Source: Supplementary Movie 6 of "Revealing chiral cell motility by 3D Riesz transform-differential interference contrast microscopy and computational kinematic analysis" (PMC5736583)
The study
The authors convert shadowed DIC images into self-luminous intensity images with a Riesz transform (RT-DIC), then use structure tensor and optical flow calculations to measure movement voxel by voxel in living cells.

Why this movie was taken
It maps motion in one growth cone (cell #2) of an embryonic day 15 mouse hippocampal neuron, unlabelled, in 3D collagen gel. Filopodia point upward from the growth cone body, which lies beneath the imaged volume. Both panels are 3D renderings seen from the backside, with RT-DIC intensity in green. Left: velocity along the local fibre axis, red for extension, blue for retraction. Right: angular velocity about that axis, red for right-screw, blue for left-screw rotation. Colours are computed, not fluorescent, and overlap with green gives mixed colours. Stacks were taken every 1 s (planes 250 nm apart); the clock runs from 0 to 5 min 10 s, played at 10× speed. Scale bar 1 µm.

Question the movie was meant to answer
How do different parts of the growth cone move along, and rotate about, their local axis over time?

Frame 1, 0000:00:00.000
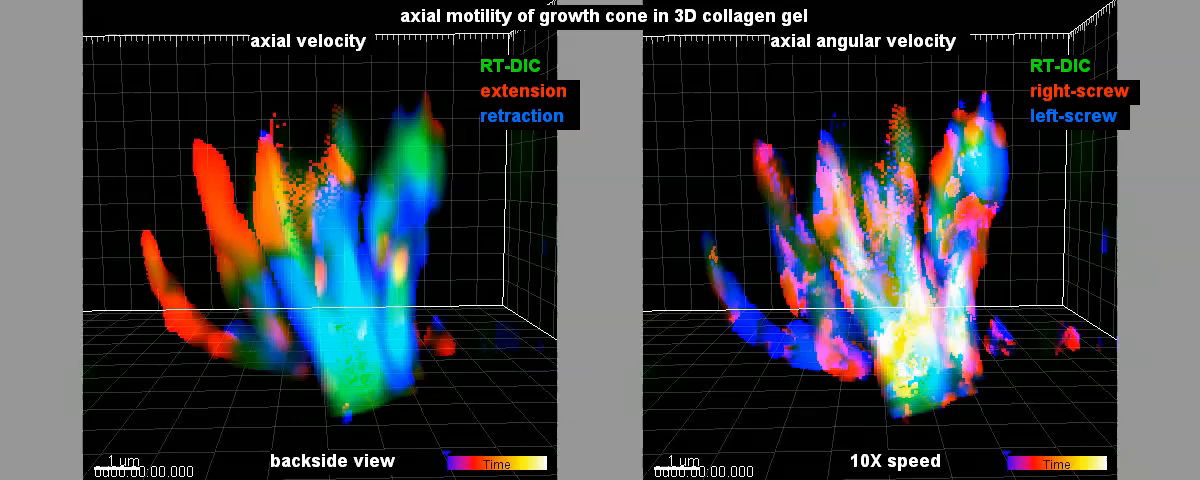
This growth cone, the motile tip of a hippocampal neurite, explores the collagen with a fan of filopodia rising from a body below the imaged volume. In growth cones generally, each filopodium holds a bundle of parallel actin filaments: assembly at the tip pushes the membrane out, while myosin II pulling and membrane resistance drive the bundle rearward, so length depends on the balance. Filopodia of hippocampal growth cones are also known to rotate, predominantly right-screw, driven by myosin V. The movie tests how these axial and rotational motions are distributed; without labels, it cannot separate actin from membrane or other moving contents.

At the start, the growth cone is not acting as one unit. The outer filopodia on one side carry extension along much of their length, whereas the central shafts and their shared base show retraction. The thick filopodium on the opposite side has little axial motion near its tip but moves rearward below. Extending distal parts above retracting bases would fit tip assembly over retrograde flow, though this is a guess. Rotation is patchier: the outermost extending filopodium is mostly left-screw, while others mix both senses, so no common handedness is evident. The speckled central region probably reflects an uncertain local axis where filopodia crowd together.

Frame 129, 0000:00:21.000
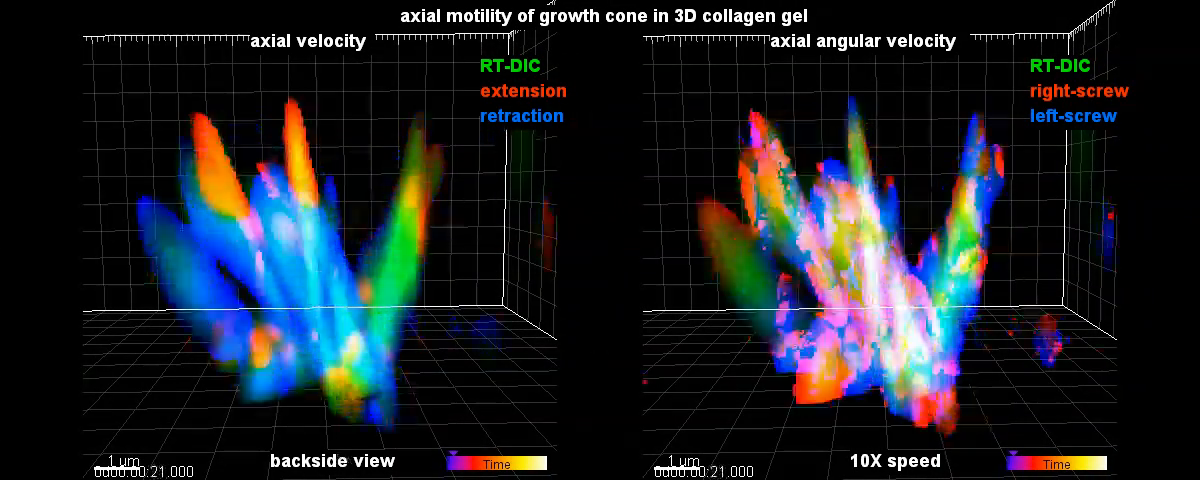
The growth cone switches between extension and retraction within seconds while its filopodia swing together and apart. By about 8 s, the filopodia on the side away from the thick one have gathered into a broad cluster extending distally. Retraction then appears in its distal part, and by about 18 s it covers most of the fan. At 21 s separate filopodia stand out again, two with extending tips above retracting shafts, while a broad outer process moves rearward. The original thin outer filopodium broke up and faded, through withdrawal or leaving the imaged volume.

The near-shared retraction suggests a common pull, probably actomyosin at the base, although movement of the whole growth cone could look similar. The return of extending tips fits local assembly over rearward flow, but the reversals argue against a steady split. The thick filopodium narrows and turns from retraction towards weak, partial extension. Rotation stays mixed, with senses changing along single filopodia, so right-screw dominance is still not evident.

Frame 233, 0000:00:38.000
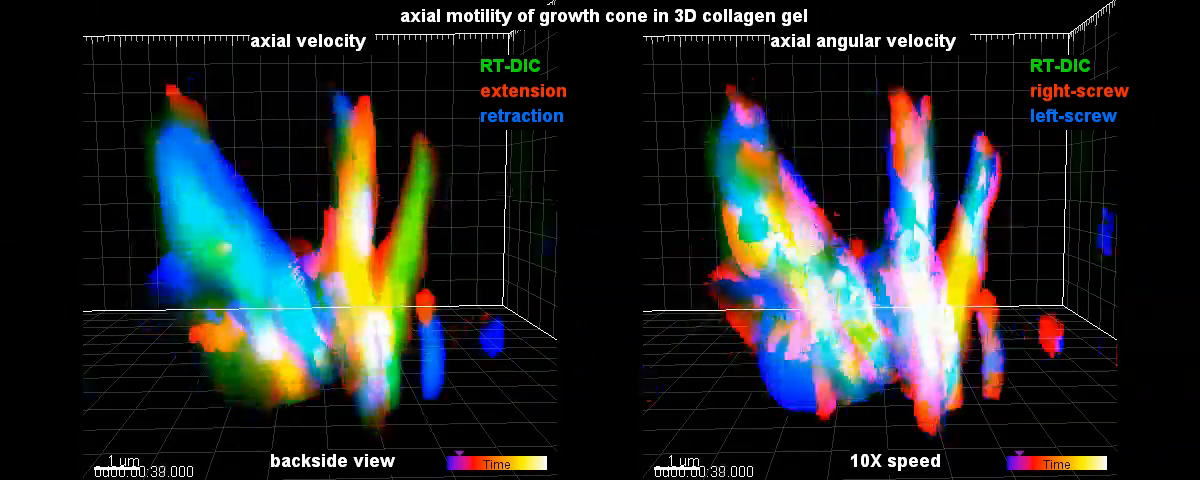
The growth cone now separates into independently moving groups. From about 24 to 30 s, retraction covers most of the fan and replaces the two extending tips. By 33 s the large outer filopodium has turned to extension along much of its length while the central pair still retracts. By 38 s they have swapped: the outer one retracts beneath a small extending tip and the central pair extends, with a gap between them. Such opposite motion makes a growth-cone-wide pull or drift insufficient, so control is probably partly local to each filopodium or its root.

The outer filopodium keeps roughly the same reach through these reversals, so retraction here need not mean shortening; rearward actin flow offset by tip assembly would fit, as would sliding membrane or bending. The broad process beside it shrinks towards the base, and the once-thick filopodium, now slim, shows little axial motion. Right-screw rotation spreads over the outer filopodia near 24 s but soon becomes mixed, so the bias is transient.

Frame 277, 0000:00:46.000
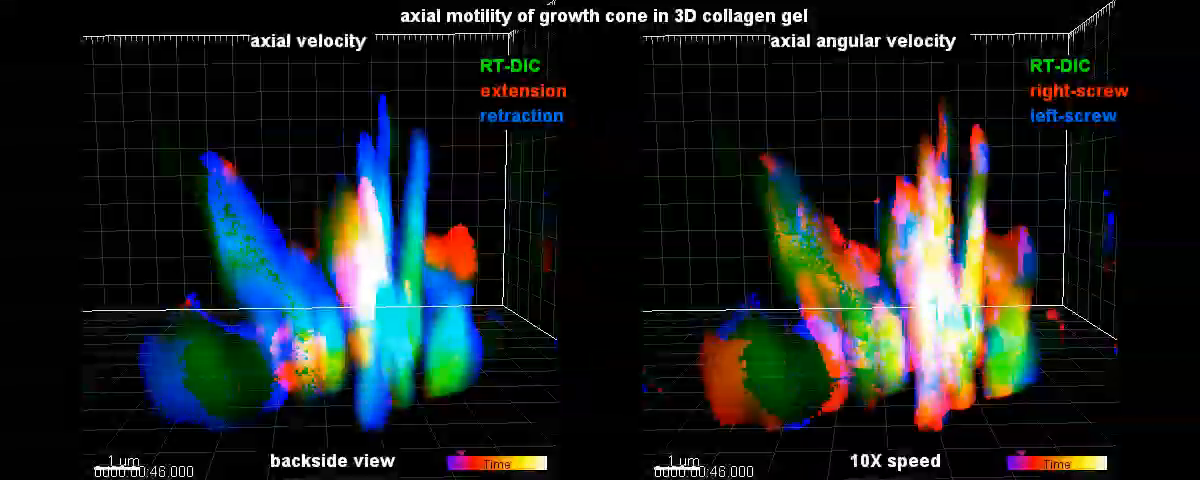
The growth cone shifts toward broad retraction, and the large outer filopodium fades from its distal end. It moves rearward from 38 s onward but keeps its reach until about 45 s. By 46 s its mapped tip sits about a micrometre lower, and the shaft is thinner and tilted toward the centre. A dim RT-DIC trace of the distal part stays close to its former reach in the companion view of the same cone, so much of this is loss of contrast, through thinning or tilting. Rearward flow outlasting tip assembly may add some true shortening.

The central pair reverses too, but retraction appears distally from about 40 s while the middle still extends, without clear shortening. A single pull on a stiff bundle should move its whole length, so local tip or membrane changes, or overlapping filopodia, are more likely. The slim filopodium joins the retraction by 43–46 s.

Protrusion persists elsewhere: a small process beyond it broadens, its extending top above a retracting base. Beside the outer filopodium's base, a bulge swells, then stands apart as a rounded mass, perhaps a membrane veil. Its rotation flips within about a second, so with its ill-defined axis it says little about filopodial handedness.

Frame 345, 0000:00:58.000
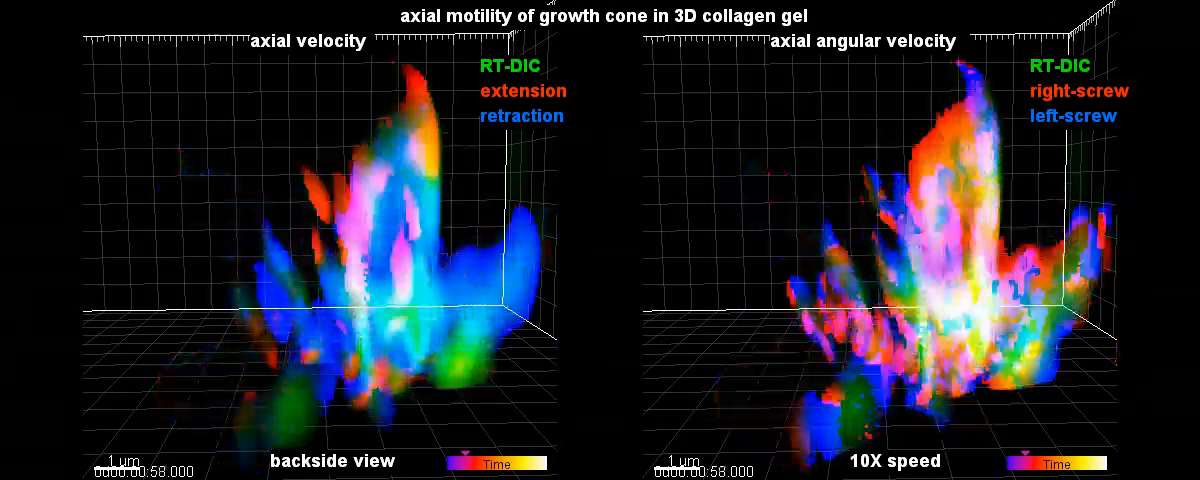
The growth cone redistributes its protrusion: the outer filopodium drops out of the maps while the central group builds a taller, broader one. The outer filopodium recovers only about half a micrometre of mapped reach by 52 s, as a thin tip. It then retracts, thins and breaks into strands, and between 56 and 58 s its upper part vanishes, leaving short, mostly retracting stubs. That is probably too fast for rearward actin flow alone. A faint RT-DIC trace of the shaft persists in the companion view of the same cone, so thinning or swinging that takes it below detection is likelier than collapse.

The central pair and slim filopodium close their gaps by 56 s. Seen from above in that companion view, a leaf-shaped outline with two bright edges opens here by 58 s, so bundles joined by spreading membrane fit better than mere overlap. Their shared tip rises about a micrometre between 51 and 56 s. It keeps extending above a partly retracting shaft, again fitting tip assembly over rearward flow. The neighbouring process grows a side horn, then switches wholly to retraction yet stays long. At 58 s the central blade shows right-screw motion along its upper edge but left-screw at its tip, so rotation remains local.

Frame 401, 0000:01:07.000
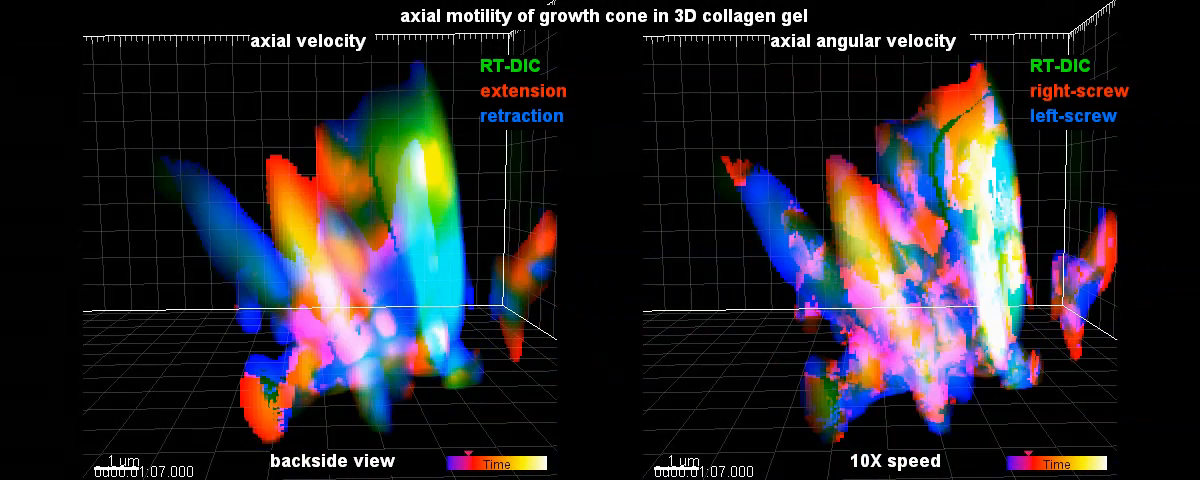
The growth cone reopens its fan as the outer filopodium returns and the central blade separates. A faint strand reappears at 59 s near the outer filopodium's former reach and is a continuous process by about 62 s, with an extending tip at first and mostly rearward motion from about 64 s. Regrowing several micrometres that fast is implausible, so an existing filopodium coming back into detection is likelier.

In the blade, extension spreads through the middle by about 61 s, then concentrates in a filopodium tilting away from the tall one. This filopodium extends at 63 s, retracts at 65 s and extends again at 67 s, while the tall one keeps its reach over a retracting shaft. Independent reversals suggest an alignment of separate bundles, perhaps joined by membrane, rather than permanent fusion.

The broad process beyond them loses its middle between 62 and 65 s, leaving a basal stub and an apparently detached distal piece, probably through thinning or withdrawal of a membrane sheet.

The returning filopodium flips between right- and left-screw almost every second until about 66 s. A sense that changes as fast as the stacks were taken cannot separate true twisting from uncertainty in the local axis, but it shows no steady one-way rotation.

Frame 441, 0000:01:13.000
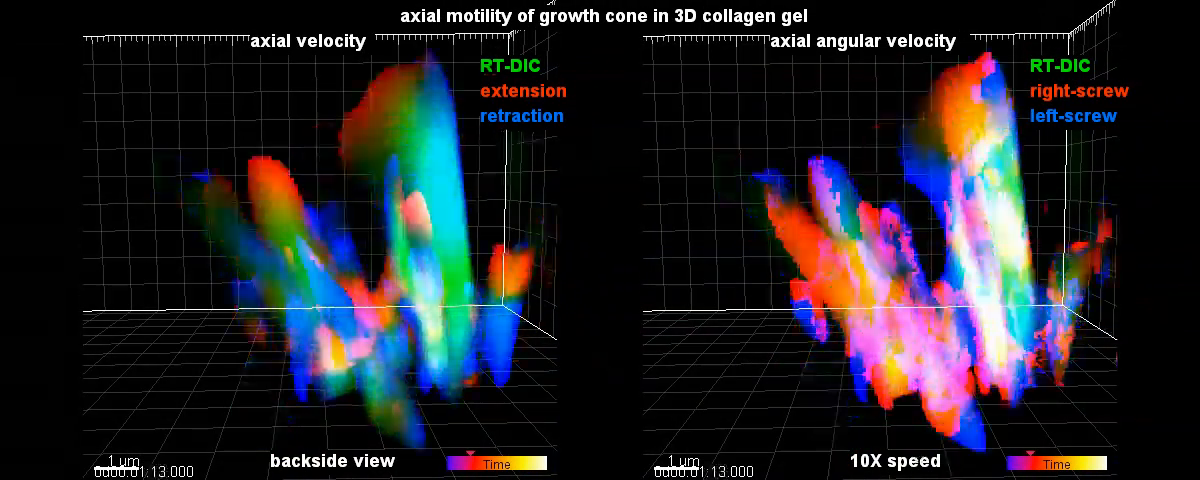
The growth cone goes through another brief, near-shared retraction, then splits into two groups that move independently. By 68 s the tilted filopodium loses its extension as retraction spreads through the middle of the blade, and by 70 s most of the fan retracts, including the tall filopodium. A common actomyosin pull, or drift of the whole growth cone, could explain this. The filopodia largely keep their reach, so it is mostly rearward movement rather than collapse.

The material between the tilted and tall filopodia breaks up by 70 s, leaving an open cleft. This supports separate bundles joined by thin membrane, although swinging apart could contribute. Recovery is local: at 72–73 s the tilted filopodium extends at its tip over a partly retracting shaft, whereas the tall one retracts along much of its length beside an extending side lobe, possibly a membrane fold.

The outer filopodium fades. It stays mostly left-screw from about 68 to 72 s while it retracts, then shows no clear sense as its tip extends at 73 s. The tilted filopodium is more mixed, so neither shows the predominantly right-screw rotation reported elsewhere.

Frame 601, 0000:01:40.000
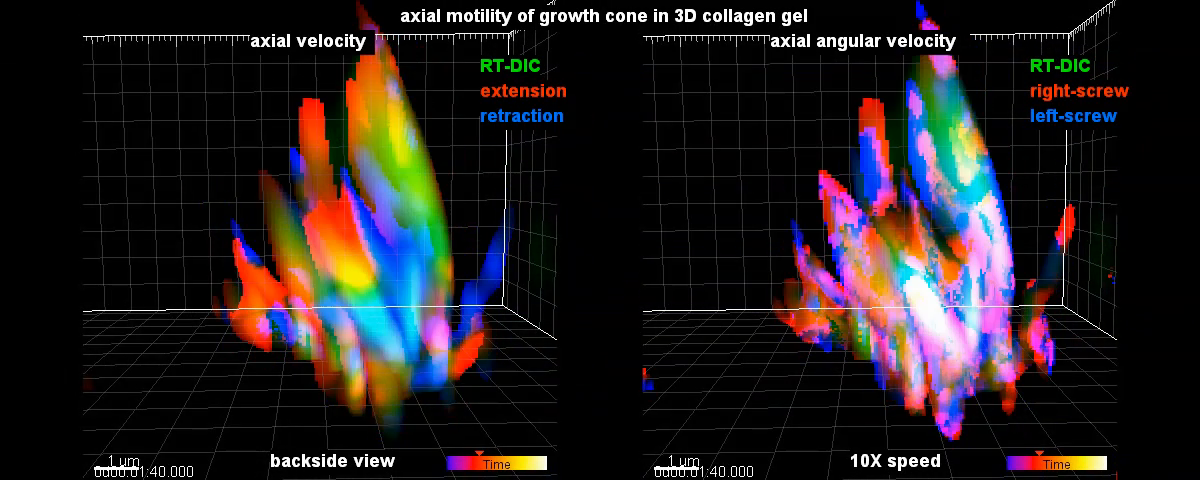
The growth cone moves its protrusion toward the tall filopodium. The tilted and outer filopodia retract along most of their length by 82 s, and by 91 s their former positions are largely empty. Meanwhile two shorter filopodia with extending tips fill the cleft beside the tall one.

After mostly retracting at 87 s, the central fan switches to near-shared extension by 91 s. This could reflect a weaker actomyosin pull with tip assembly continuing. Whole-cone drift alone is insufficient because the far-side process retracts at the same time. Extension then persists distally while retraction spreads through the shafts, and by 100 s the tall filopodium reaches about a micrometre farther. Net growth fits assembly outpacing rearward flow, although tilting could contribute.

An extending sheet-like area at 91 s gives way to separate processes, consistent with transient membrane between bundles. The tall filopodium's upper part changes sense almost every second from about 78 to 82 s, then is mostly left-screw until about 93 s, through both the retraction at 86–88 s and the extension that follows. Rotation and axial motion therefore do not appear rigidly coupled.

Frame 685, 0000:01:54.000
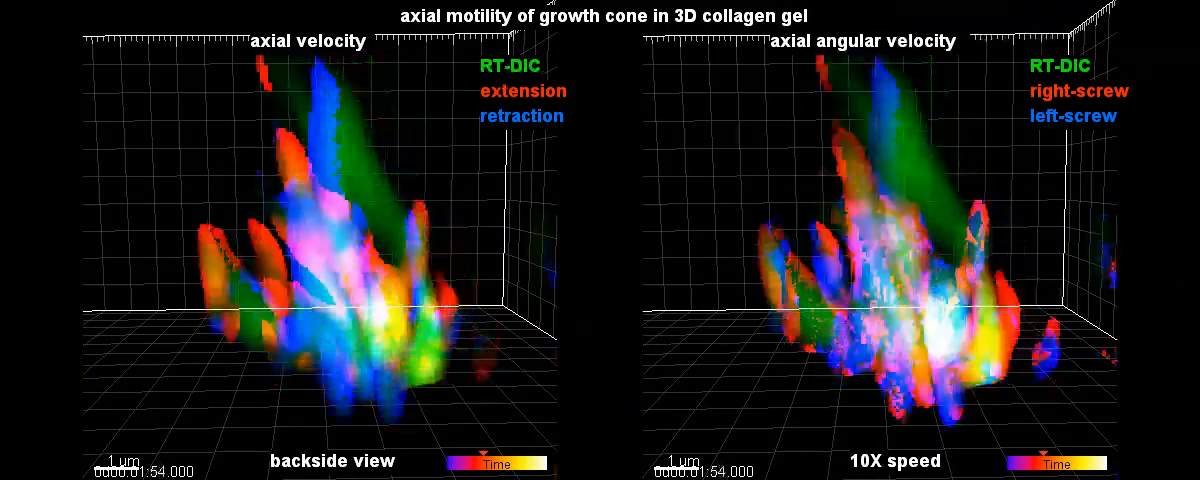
The tall filopodium stops its net advance and then goes nearly silent while the growth cone builds new protrusions around it. Its upper part switches from extension to retraction by 105 s and still retracts at 107 s without obvious shortening, again fitting rearward flow balanced by tip assembly. By 112 s most of it shows neither axial nor rotational signal, although its RT-DIC intensity persists. It also leans toward the cleft, so it may be sweeping sideways, which these maps would not show; balanced assembly and flow, attachment to collagen, or motion below detection are alternatives.

The two shorter filopodia in the cleft retract by 105 s and largely vanish by 107 s. Central extension replaces them, but by 114 s much of this region retracts beneath an extending filopodium. Beside it, a process overlapping the silent one retracts with left-screw motion.

Before falling silent, the tall filopodium's upper part was mostly left-screw from about 101 to 106 s, both before and after it turned to retraction, then partly right-screw by about 110 s. Twist again does not follow axial direction.

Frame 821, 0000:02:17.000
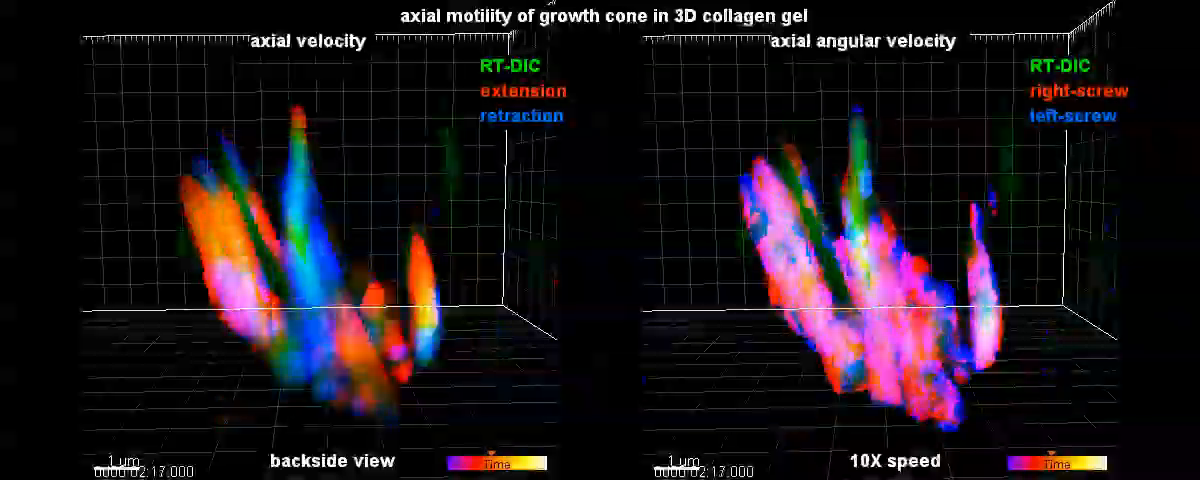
The growth cone makes a brief shared extension, then pulls back and loses the tall filopodium. By about 118 s the silent filopodium extends along most of its length with its neighbours, so its silence was a short pause, not lasting attachment. At 121 s extension persists only in its upper part. After a partial retraction it falls largely silent again at about 125–127 s, then by 130 s stands upright, apart from the fan and retracting throughout.

Its visible length falls by some 3–4 µm between 130 and 137 s, about half a micrometre per second. That is faster than rearward actin flow usually reported in growth cones, so bundle collapse, tilting or fading probably contributes; faint RT-DIC signal remains beyond the stub, which already extends again.

Retraction also sweeps the central fan by 130–133 s, suggesting a common pull, but the outer group extends at 130 s, retracts at 133 s and broadly re-extends by 137 s. Control therefore still looks partly local. While the tall filopodium retracts steadily from about 128 to 133 s, its rotation goes from left-screw to mixed and back to left-screw, again separating twist from axial direction.

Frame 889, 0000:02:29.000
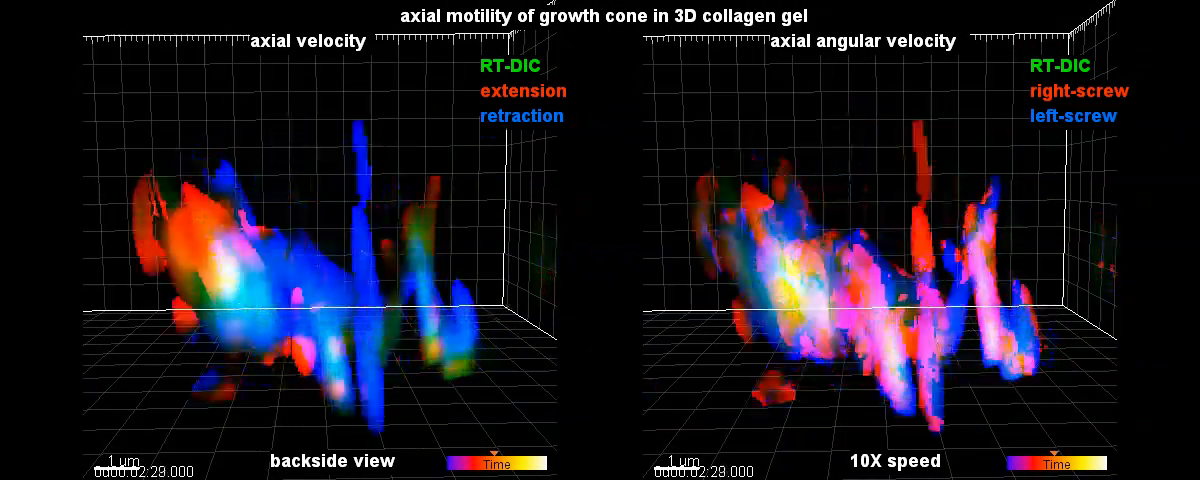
The growth cone undergoes another near-shared retraction, then moves its protrusion to the two sides while the centre shortens. From about 139 to 142 s the outer group and central fan turn almost entirely to retraction, but the former tall filopodium keeps an extending tip, so any common actomyosin pull does not override local control. The outer group holds its reach; the slender central filopodium loses nearly 2 µm between 142 and 144 s, probably too fast for rearward actin flow alone, so buckling, swinging or fading likely contributes.

By 149 s the outer group broadens, extending distally over a retracting base. Between it and the former tall filopodium, a thin process extends at 146 s, then stands about a micrometre higher yet retracts throughout with right-screw motion distally.

The former tall filopodium regains some 2 µm by about 146 s, partly where faint signal had remained, suggesting its earlier loss was partly tilting or fading. A lobe at its base switches from extension to retraction.

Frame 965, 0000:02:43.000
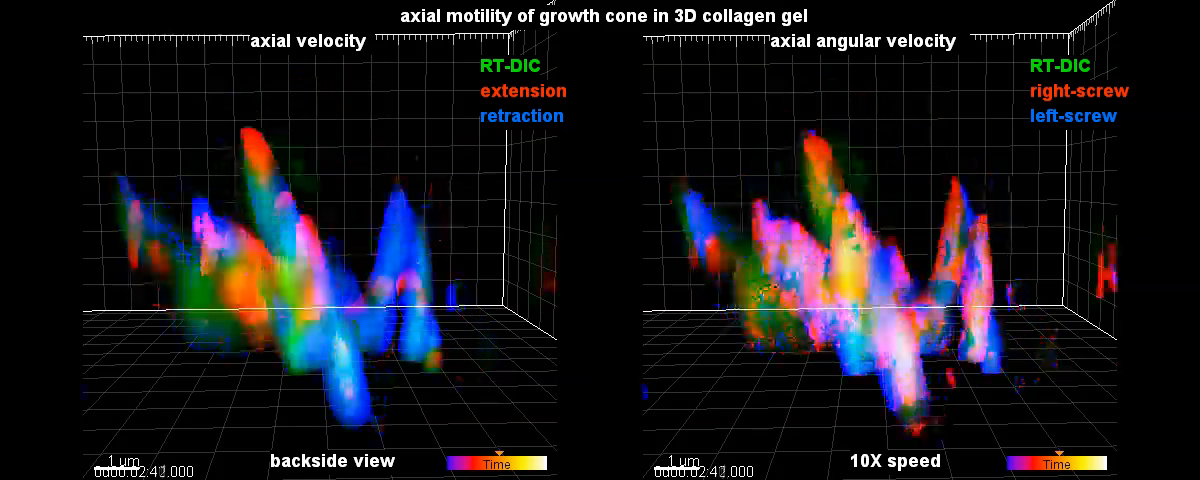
The growth cone turns the retracting thin process into an advancing one, then replaces that advance with a broad, leaning retraction. The thin process reverses to extension in its upper part by 151 s and gains about a micrometre by about 153 s. By 155 s a much thicker process stands there, tilted toward the outer group and retracting nearly throughout. Such widening in about two seconds is probably too fast for building a thicker actin bundle; convergence with neighbours, membrane spreading or swinging is likelier. It shortens and leans by 160 s, then regains an extending tip over a retracting shaft.

The outer group's extension dies away by 153 s, leaving it nearly motionless, before it retracts by 155–158 s. Meanwhile its inner base extends beneath retracting tips, the reverse of the usual pattern. By 163 s an extending process fills this region, perhaps a new protrusion rising from the base.

The former tall filopodium extends at 158 s while the centre retracts, again showing local control. The thin process keeps right-screw rotation as retraction becomes extension, then turns largely left-screw while still extending, so twist does not follow axial direction.

